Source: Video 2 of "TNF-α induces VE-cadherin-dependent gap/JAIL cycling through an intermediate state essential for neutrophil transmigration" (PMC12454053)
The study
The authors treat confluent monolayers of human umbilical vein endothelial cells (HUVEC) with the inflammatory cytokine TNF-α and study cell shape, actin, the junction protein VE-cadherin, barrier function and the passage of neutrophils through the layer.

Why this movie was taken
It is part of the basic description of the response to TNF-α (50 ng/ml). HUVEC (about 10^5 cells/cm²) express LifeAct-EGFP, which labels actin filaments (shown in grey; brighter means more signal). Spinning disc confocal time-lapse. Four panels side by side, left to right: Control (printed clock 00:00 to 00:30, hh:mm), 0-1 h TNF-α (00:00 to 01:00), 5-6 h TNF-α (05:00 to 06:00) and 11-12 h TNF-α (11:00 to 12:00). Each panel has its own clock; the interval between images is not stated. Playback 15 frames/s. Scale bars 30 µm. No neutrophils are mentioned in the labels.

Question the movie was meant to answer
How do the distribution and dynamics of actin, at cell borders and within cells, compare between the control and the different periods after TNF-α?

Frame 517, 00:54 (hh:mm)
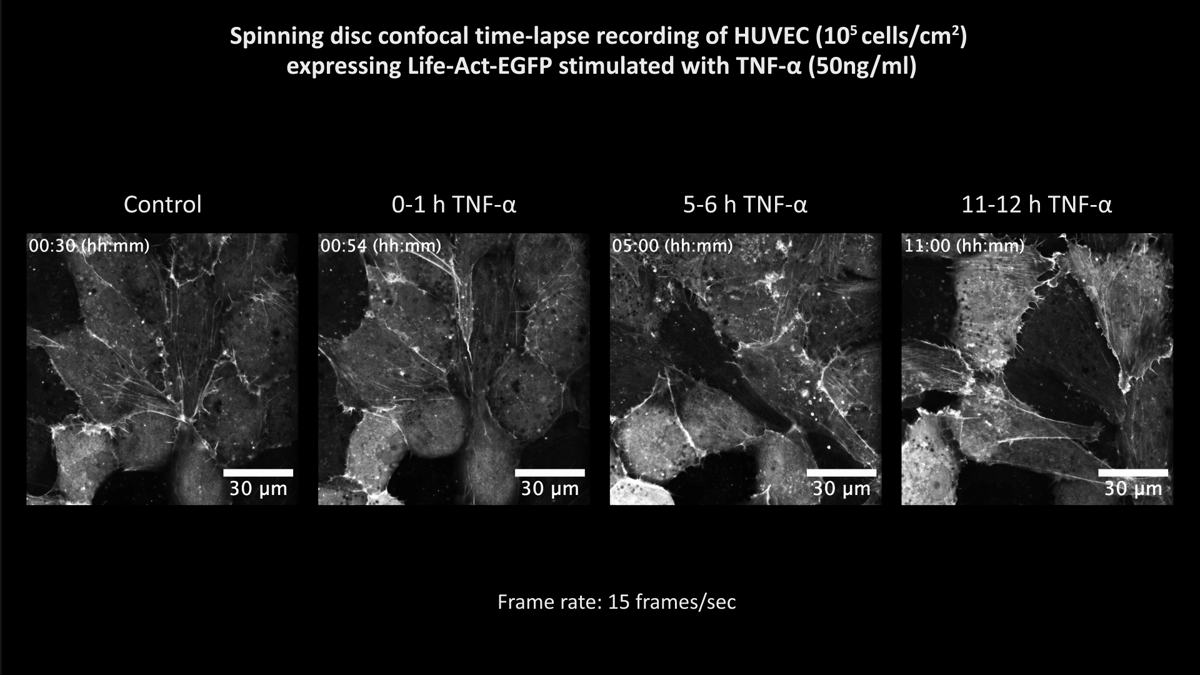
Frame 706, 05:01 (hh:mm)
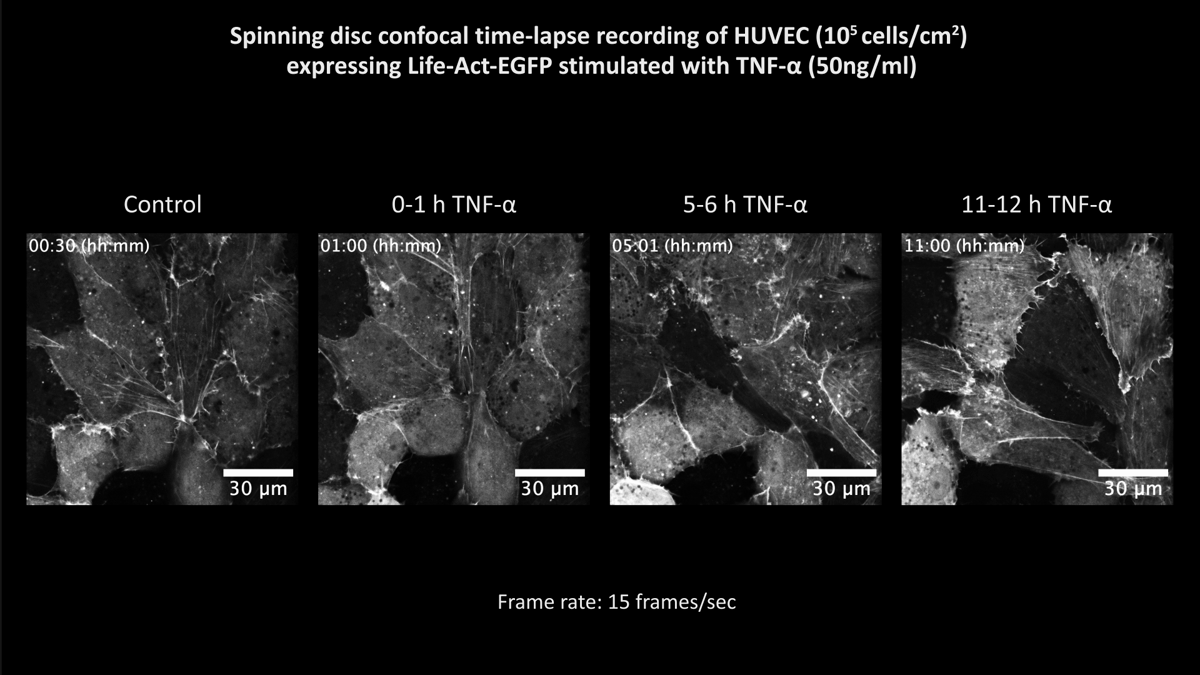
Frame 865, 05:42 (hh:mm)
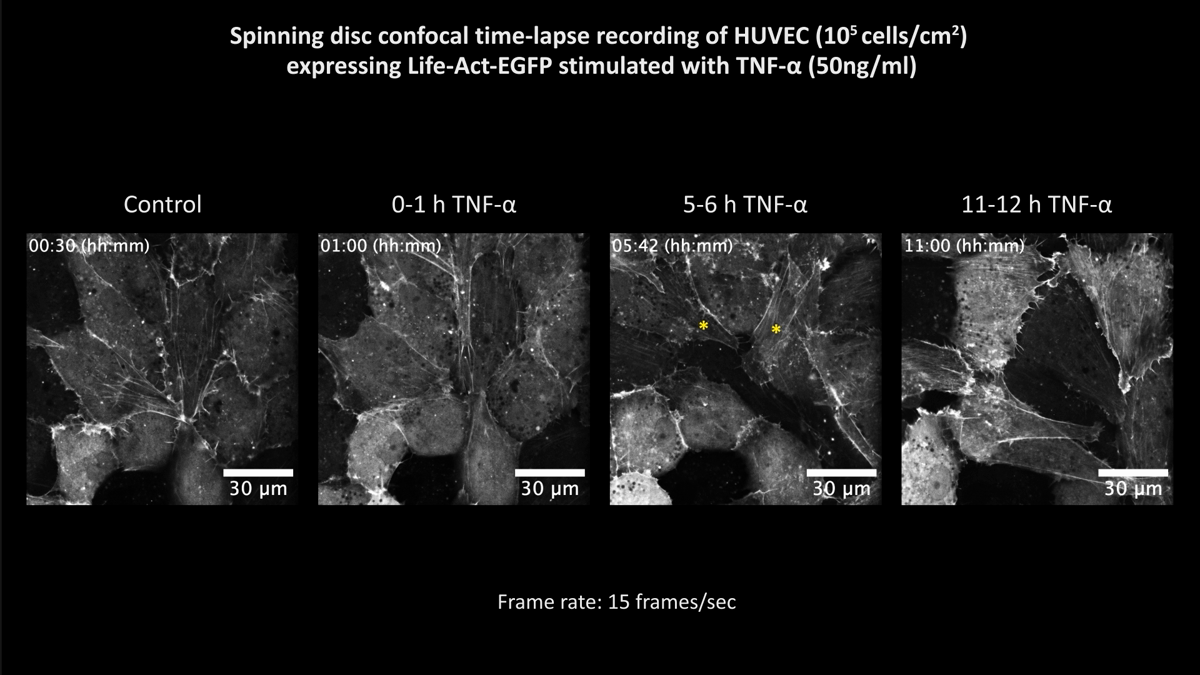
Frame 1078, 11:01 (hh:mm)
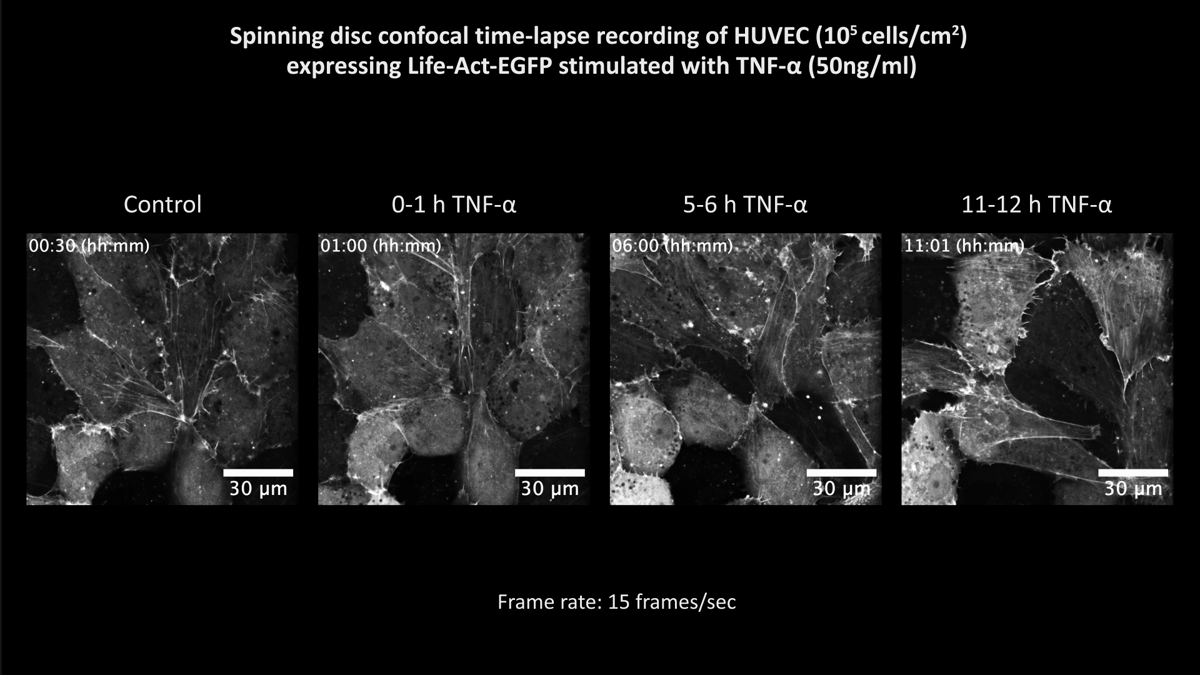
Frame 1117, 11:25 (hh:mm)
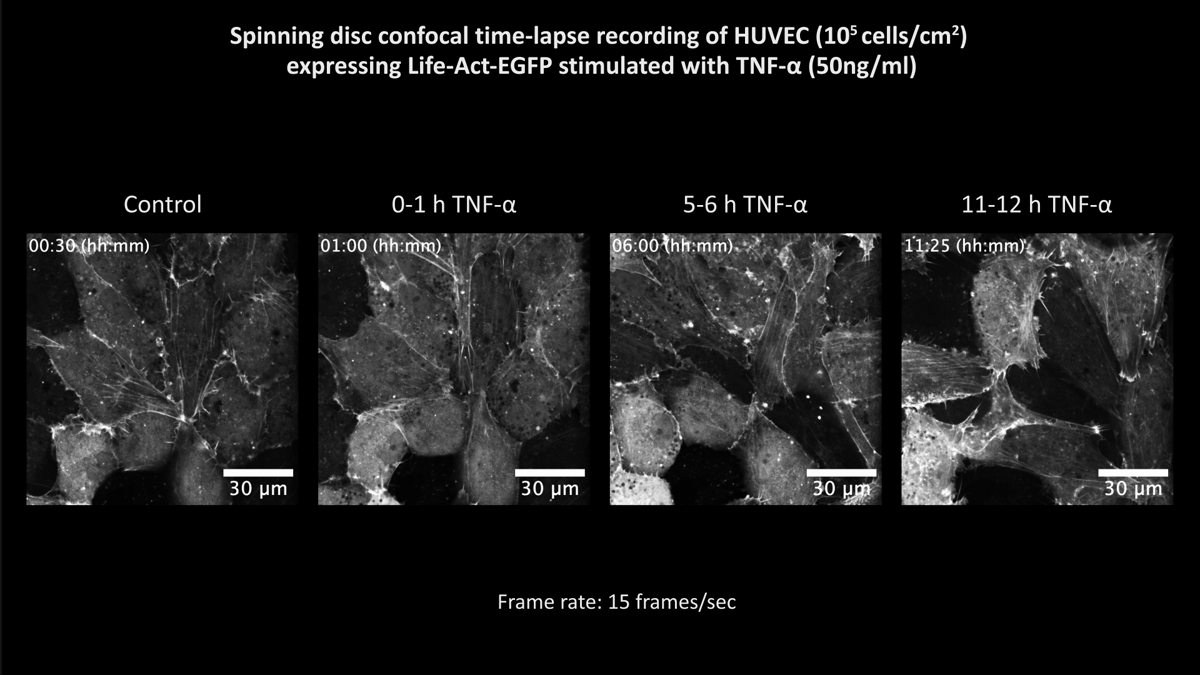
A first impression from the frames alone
One endothelial cell crosses a dim neighbour and reaches new neighbours without opening an obvious hole. Seen: between about 05:40 and 06:00 the striated cell drives a ragged actin-rich tip across the dim elongated cell until it borders the rounded lower cells. The dim cell remains recognisable on both sides of the crossing. Parallel fibres align with the path, and a continuous actin line forms along the right flank by 06:00. Known: neighbour exchange in epithelia usually shrinks a shared junction and keeps the cells side by side. Inference: this looks more like crawling over or under a neighbour, so coverage may be kept while junctions are remade. If TNF-α favours overlap, the layer could reorganise without large gaps. Overlap is unproven because the dim cell expresses little LifeAct and could have been split or pushed aside.

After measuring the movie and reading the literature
Vessel-lining cell pushes between two dim areas
In one event in a TNF-treated sheet of blood-vessel cells, a cell pushes about 20 µm through a dim strip in under half an hour and meets the cells beyond, but the movie cannot tell whether it climbed over a neighbour, pushed it aside or swapped partners in the ordinary way.

The tests that would decide this case cannot be run: there are no z-sections, no membrane or VE-cadherin label, no tracer and no time-matched untreated panel. What follows is one event in one field.

At 5-6 h of TNF-α a fibre-filled endothelial cell, marked by the authors with the right asterisk, really does drive a ragged lamellipodium through a dim strip and reach the rounded cells beyond. The tip travels about 20 µm in 26 minutes. The dim neck in front of it narrows from about 10 µm at 05:45 to near nothing at 05:54-05:58, although at looser thresholds several micrometres remain at 06:00.

Three parts of the first account need correcting. The dim zone is not securely one cell: at 05:00 it is already two areas, separated by a grey bridge, which merge in the image over the next quarter hour. The event may re-separate two dim cells, an ordinary neighbour exchange. The lower cells take part: their corner extends a protrusion from 05:47 and meets the tip. And a slit darker than the dim cell opens on the advancing cell's left flank, about 18 µm² at 05:33, then fills as the lamellipodium spreads. Its level matches the nearly unlabelled cell in the field, so gap and unlabelled cell cannot be distinguished, but 'no hole' cannot be claimed.

Crossing over or under remains possible. A bright spot carried by the left strip at 05:00 is tracked to the right of the tip by 05:51, while another spot stays left, so strip material lies on both sides. Fine fibres run through the crossing place until about 05:47. Yet the spot fades strongly at 05:39, the strip may be the right-hand cell's tail, and lines suggesting a border appear between the two spots. Brightness under the tip does not discriminate. I put ordinary exchange or pinching at about 65% and crossing at 25-30%.

The source paper reports faster migration within the layer, large overlapping lamellipodia and gap/JAIL cycling at this time, refers to this movie, boxes this cell's fibres in Fig. 1e, and draws overlapping lamellipodia and migrating cells in its scheme. The exchange itself is not stated in what I read. Endothelial cells moving over each other are published in zebrafish, and polar lamellipodia driving migration within HUVEC layers under VEGF are published too. The other movies cannot test recurrence. No link to TNF or to preserved coverage is shown.

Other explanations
1. Crossing over or under one continuous dim cell (about 25-30%). For: 1 tracked spot from the left strip ends right of the tip while another stays left, so strip material lies on both sides; fibres through the crossing place until about 05:47; translucent lamellipodium. Against: spot contrast falls from about 33 to 7 at 05:39, so identity is likely but not certain, and it could be a vesicle or debris on top; the same track fits a strip that is the tail of the right-hand cell, with a border between the two spots; no dim-cell feature was seen to persist under the tip. Tip signal (median 28-37 against 13-15 in the dim cell) is compatible with replacement or overlay and does not discriminate.
2. Tail retraction or severing, the tip filling the space: included in the 65%; no recoil measured.
3. Display or focus artefact (below 5%): the motion runs through consecutive changing frames; freezes identified. Focus change may blur edges.
4. A TNF-specific behaviour: untested; n = 1, no time-matched untreated panel.

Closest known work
Nearest: PMC6119192 (opened): zebrafish junction-based lamellipodia let endothelial cells move over each other while keeping the seal; same idea, but angiogenesis, junction markers, no TNF and no prominent stress fibres. PMC5738342 (opened in passages): HUVEC with VEGF, large JAIL at cell poles overlap neighbours and drive migration, stress fibres at the leading edge; nearly the same morphology, other stimulus. PMC7815704 (opened in passages): review, JAIL overlap adjacent cells and allow individual migration within an intact monolayer. PMC4320108 (abstract only): local lamellipodia and endothelial barrier. PMC12454053: source. Left as new: one unquantified example of a new contact made through a dim strip under TNF; searches found no direct match for TNF-induced neighbour exchange or crossing.

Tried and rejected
Shortest distance between bright tip and lower cells: unstable, other bright cells were picked; not used. Its fixed-dot drift check locked onto brighter pixels; not used. First spot tracker slipped at 05:45 and after 05:51; replaced by a check. Tracks from all 11 spots in the dim area at 05:00: only 3 had no missed frame, of which 1 (the spot above) ended right of the crossing and 2 stayed left; the others missed 3-17 frames and are not trusted. Left and right dim intensities (15/20 mid-movie, 16-17/15 later) do not tell one cell from two. Tip-over-dim brightness does not test overlap. 'No hole' rejected as stated because of the dark slit.

